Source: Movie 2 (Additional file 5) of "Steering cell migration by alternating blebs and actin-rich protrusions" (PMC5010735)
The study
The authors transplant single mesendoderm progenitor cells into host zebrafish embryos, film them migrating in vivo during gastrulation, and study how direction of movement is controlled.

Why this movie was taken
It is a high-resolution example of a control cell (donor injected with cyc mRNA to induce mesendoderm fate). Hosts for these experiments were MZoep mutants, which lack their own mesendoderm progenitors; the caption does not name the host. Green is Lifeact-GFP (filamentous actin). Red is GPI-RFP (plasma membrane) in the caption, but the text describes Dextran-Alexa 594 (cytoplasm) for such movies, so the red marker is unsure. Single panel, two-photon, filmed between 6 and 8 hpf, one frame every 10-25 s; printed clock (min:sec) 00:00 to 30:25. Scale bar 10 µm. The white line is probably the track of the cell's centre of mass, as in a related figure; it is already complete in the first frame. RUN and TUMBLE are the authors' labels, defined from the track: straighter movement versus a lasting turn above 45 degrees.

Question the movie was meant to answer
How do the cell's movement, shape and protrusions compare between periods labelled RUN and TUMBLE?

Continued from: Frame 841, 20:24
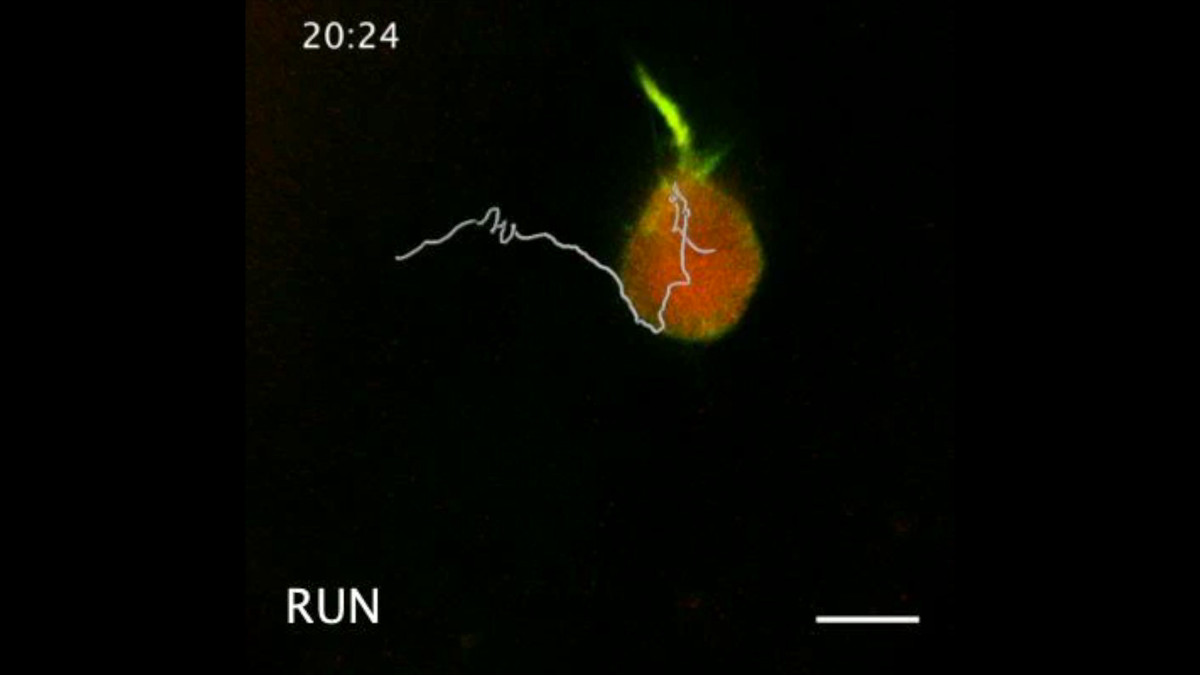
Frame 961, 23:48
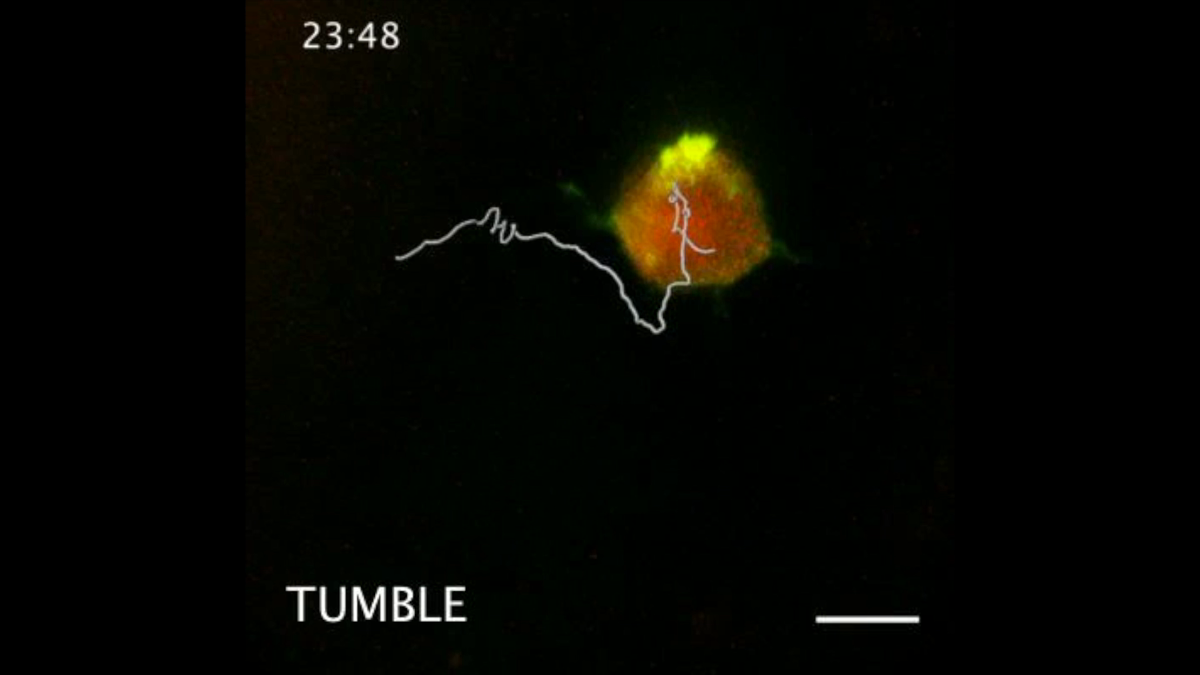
The cell is ending its run as its reinforced front process fails, while the body still moves up behind it. The actin bundle separates into strands by 20:54 and extends to at least 16 µm with a sharp kink by 21:25. It then collapses to a crooked, thickened stub by 22:06 as TUMBLE begins, probably through lost adhesion. Heavy actin therefore did not secure a lasting front, which weakens the last note's emphasis on reinforcement.

The rear gains about 5 µm overall, pausing between 21:25 and 22:06. Actin patches brighten on one flank at 22:06, and by 22:36 a rounded, cytoplasm-filled bulge swells around the process base, beyond its bright actin. This is probably a bleb driven by contraction, but it has retracted by 23:07.

Actin then collects at the process base into a dense cap, and the last spike is gone by 23:48. The cap may mix retracted bundle with new polymerisation. Filopodia now extend from both flanks, so protrusion is dispersing, without a visible turn yet.

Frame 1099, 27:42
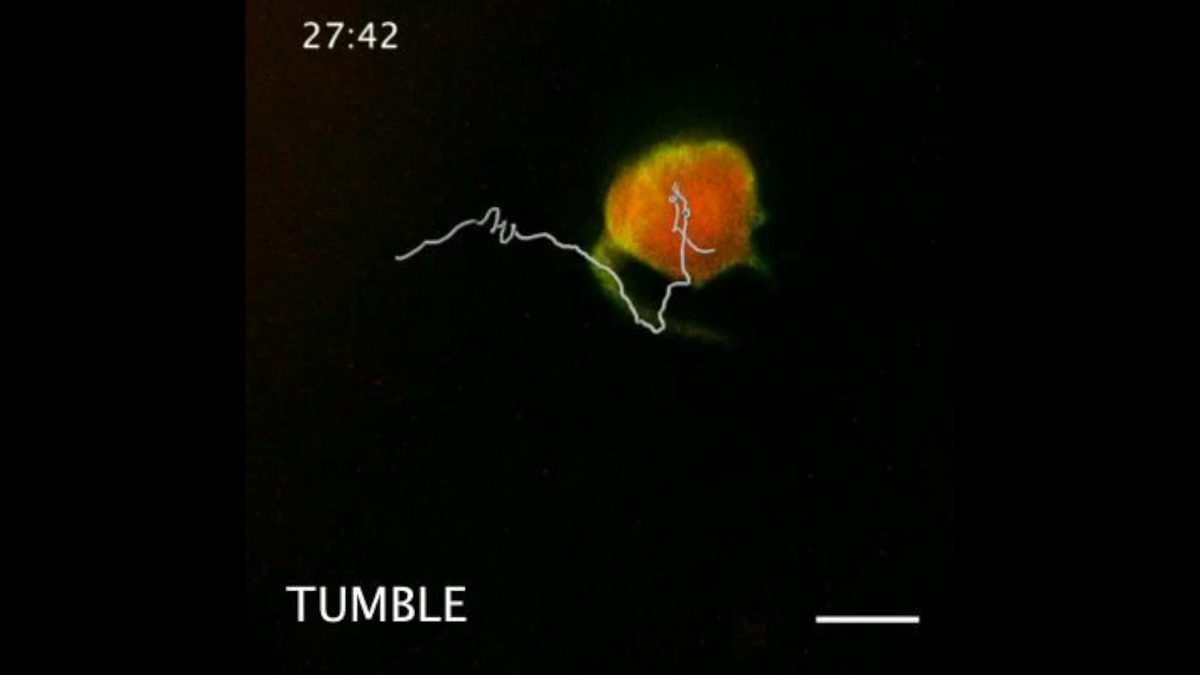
The cell is tumbling as its main protrusion swings from the old front, along one flank and then toward the rear, while the body makes only about 1 µm net progress. The actin cap sprouts several spikes by 24:28, so it was active in protrusion and not just retracted bundle. By 24:59 the spikes have become one thick spike, with actin spreading along the neighbouring shoulder.

The spike then pivots about its base. It leans by 25:20, juts out sideways by 26:00 and lies folded along the flank as a dense actin band by 26:21, its tip having turned about 90° around the body in 75 s. This smooth swing fits an existing bundle folding over better than successive new sites of polymerisation, though actin at the old base fades meanwhile. Small filopodia on the opposite flank persist and shift little, so rotation of the whole cell is unlikely. The swing could come from lost grip plus pulling by surrounding tissue or the cell's own cortex.

By 27:01 cytoplasm fills an actin-lined corner farther back. From 27:11 a thin process reaches about 13 µm outward from this corner, then sweeps on in the same sense, and by 27:42 it curves about 15 µm beneath the former rear, roughly toward the coming path. It may be the folded bundle freed again or a new outgrowth. The old front, now actin-poor, swells 2-3 µm at 27:01, then withdraws as faint actin lines it, probably a bleb. Polarity is still unsettled.

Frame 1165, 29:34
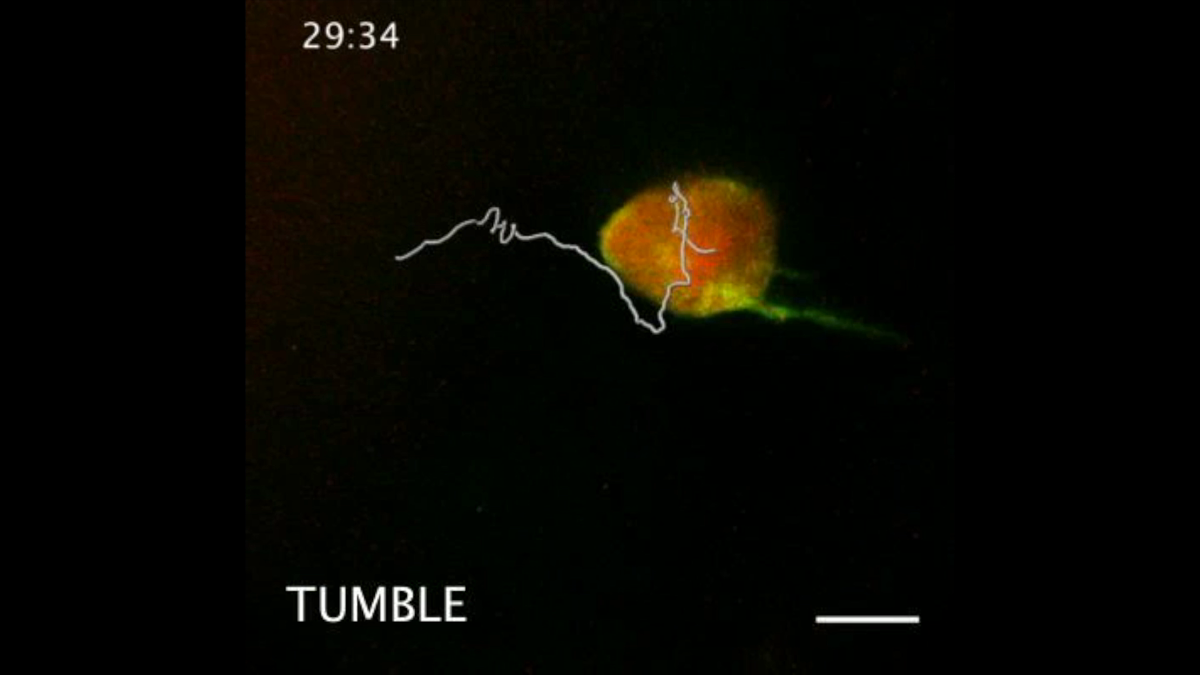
The cell is resolving its tumble around the long process while its body contracts down toward it. The old front draws back about 4 µm and brightens into a dense actin band by 28:13, fitting actomyosin contraction, though compaction or new polymerisation could contribute. The body closes the gap with the curved process, which lies along its underside by 28:02 and now emerges on the side facing the coming path.

A small bulge beside the band gains actin by 28:33. By 28:54 a rounded, actin-poor bleb projects 4-5 µm beyond the old cortex on that flank, roughly opposite the process. The cell's outline grows by only about 2 µm there, because the actin arc moves inward as the bleb fills. The old actin arc then disperses, and the bleb merges into the body with only a thin actin edge. Blebbing again does not set direction; it may release pressure.

The process straightens and its tip advances about 17 µm overall. By 29:34 actin gathers at its base as the flank actin fades, so polarity is probably settling there.

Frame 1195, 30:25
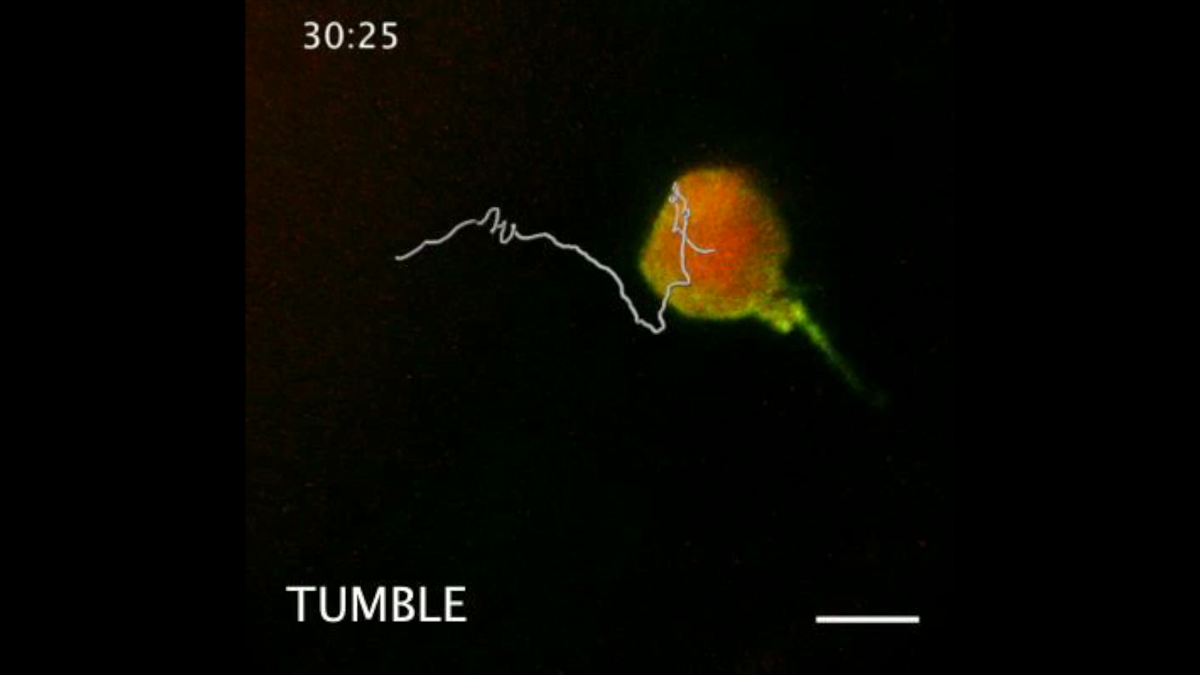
The cell ends the movie still in TUMBLE but with one dominant protrusive site, supporting the view that polarity is settling there. Its rear draws in about 4 µm in 51 s while the opposite side gains only 1-2 µm, so the body shortens along this axis. The bright rear actin fades as the rear moves, which fits cortical contraction.

Filamentous actin builds at the process base. The process kinks by 29:55, a fine neighbouring filopodium seems to bridge to it, and by 30:25 the gap has filled into an actin-rich knob. Folding of the shaft, new polymerisation or both could form this. The distal shaft swings by roughly 35-40°, so its grip was probably weak or moved with the tissue, and the body does not yet follow its new angle.

A rounded, actin-poor bulge swells on the former front by 29:55, then broadens into the body contour by 30:15. It is probably another bleb, and again the body does not move toward it.

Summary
A single mesendoderm progenitor moves by repeatedly building an actin-rich protrusive front and drawing its body toward it. Filopodia explore, polymerisation thickens some of them, and the body follows, probably through grip at the front and contraction behind. The cell first runs toward one stalk at about 4 µm/min (00:00-02:12). It then rounds, grows a competing forked spike and rocks sideways as blebs and cortical actin alternate on opposite sides, before resuming from the old stalk side (02:12-08:19). A second run advances through an actin-lined wedge, then a fan of spikes (08:19-13:25). In the next tumble the cell assembles actin on its former rear side and turns by about 125° (13:25-16:49). It runs back along a new process that fails at about 21:25-22:06. In the last tumble a thick spike swings from the old front onto one flank, and a long process then sweeps beneath the cell to become the dominant site at 30:25, with further blebs along the way.

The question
The movie answers this partly. Net speed is about 4.1, 2.4 and 1.7 µm/min in the three runs and 1.3, 0.7 and 0.3 µm/min in the three tumbles. The tumbling cell is not still: its path speed in 30 s steps is 1.7-2.9 µm/min, overlapping the 2.0-4.0 µm/min of runs. The path is less straight (net over path 0.15-0.46, against 0.8-1.0), but the labels were defined from the track, so this contrast is partly built in. Shape differs too: mean length-to-width ratio is 1.2-1.4 in runs and 1.1-1.2 in tumbles, apart from brief stretching by blebs. Runs generally show protrusion concentrated on the side facing the path, with the body following (00:00, 09:20, 19:53). In tumbles protrusions are dispersed, competing or relocating (05:16, 13:25, 23:48). Large bleb-like bulges occur in the first and last tumbles but not in the second, which turned most sharply. The contrast is not absolute: the second run uses two sites, and the last tumble ends with one dominant process. With one cell, and the last tumble unfinished, the movie cannot show frequency or cause.

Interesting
1. In the first tumble, cortical actin brightens alternately on opposite sides about every 95 s, and six bleb-like bulges appear facing the bright side, swinging the cell's centre 2-3 µm across its path (03:34-08:19). A contraction-pressure oscillation could make the track zigzag without steering. In related work, more blebbing lowered the directional persistence of such cells without changing instantaneous speed (PMC2994655). Confidence is moderate for the alternation, seen over about three cycles, and low for the mechanism. Test: image myosin and membrane in 3D, then lower contractility and ask whether rocking and zigzags stop together.

2. Neither length nor heavy actin secures a front. A filopodium reaching about 20 µm collapses by 17:20 as a new front forms opposite it, and an intense bundle fails after 21:25. In another control movie of the study, a cell also turns by building an actin-rich front opposite its old, thinning protrusion. Adhesion may decide which protrusions last. Confidence is high for the collapses, low for the cause. Test: image cadherin or integrin adhesions with tension sensors, and cut protrusions by laser, measuring recoil.

3. In the last tumble the main spike folds over by about 90° in 75 s (24:59-26:21), and the later process sweeps on the same way (27:11-28:02) while filopodia on the other flank shift little. Polarity may be relocated by a physical swing of a bundle, perhaps after it loses grip. Confidence is high for the swing, low that both are one bundle or that it sets polarity. Test: photoconvert actin in the spike and follow it, with host cells labelled to reveal tissue movement.

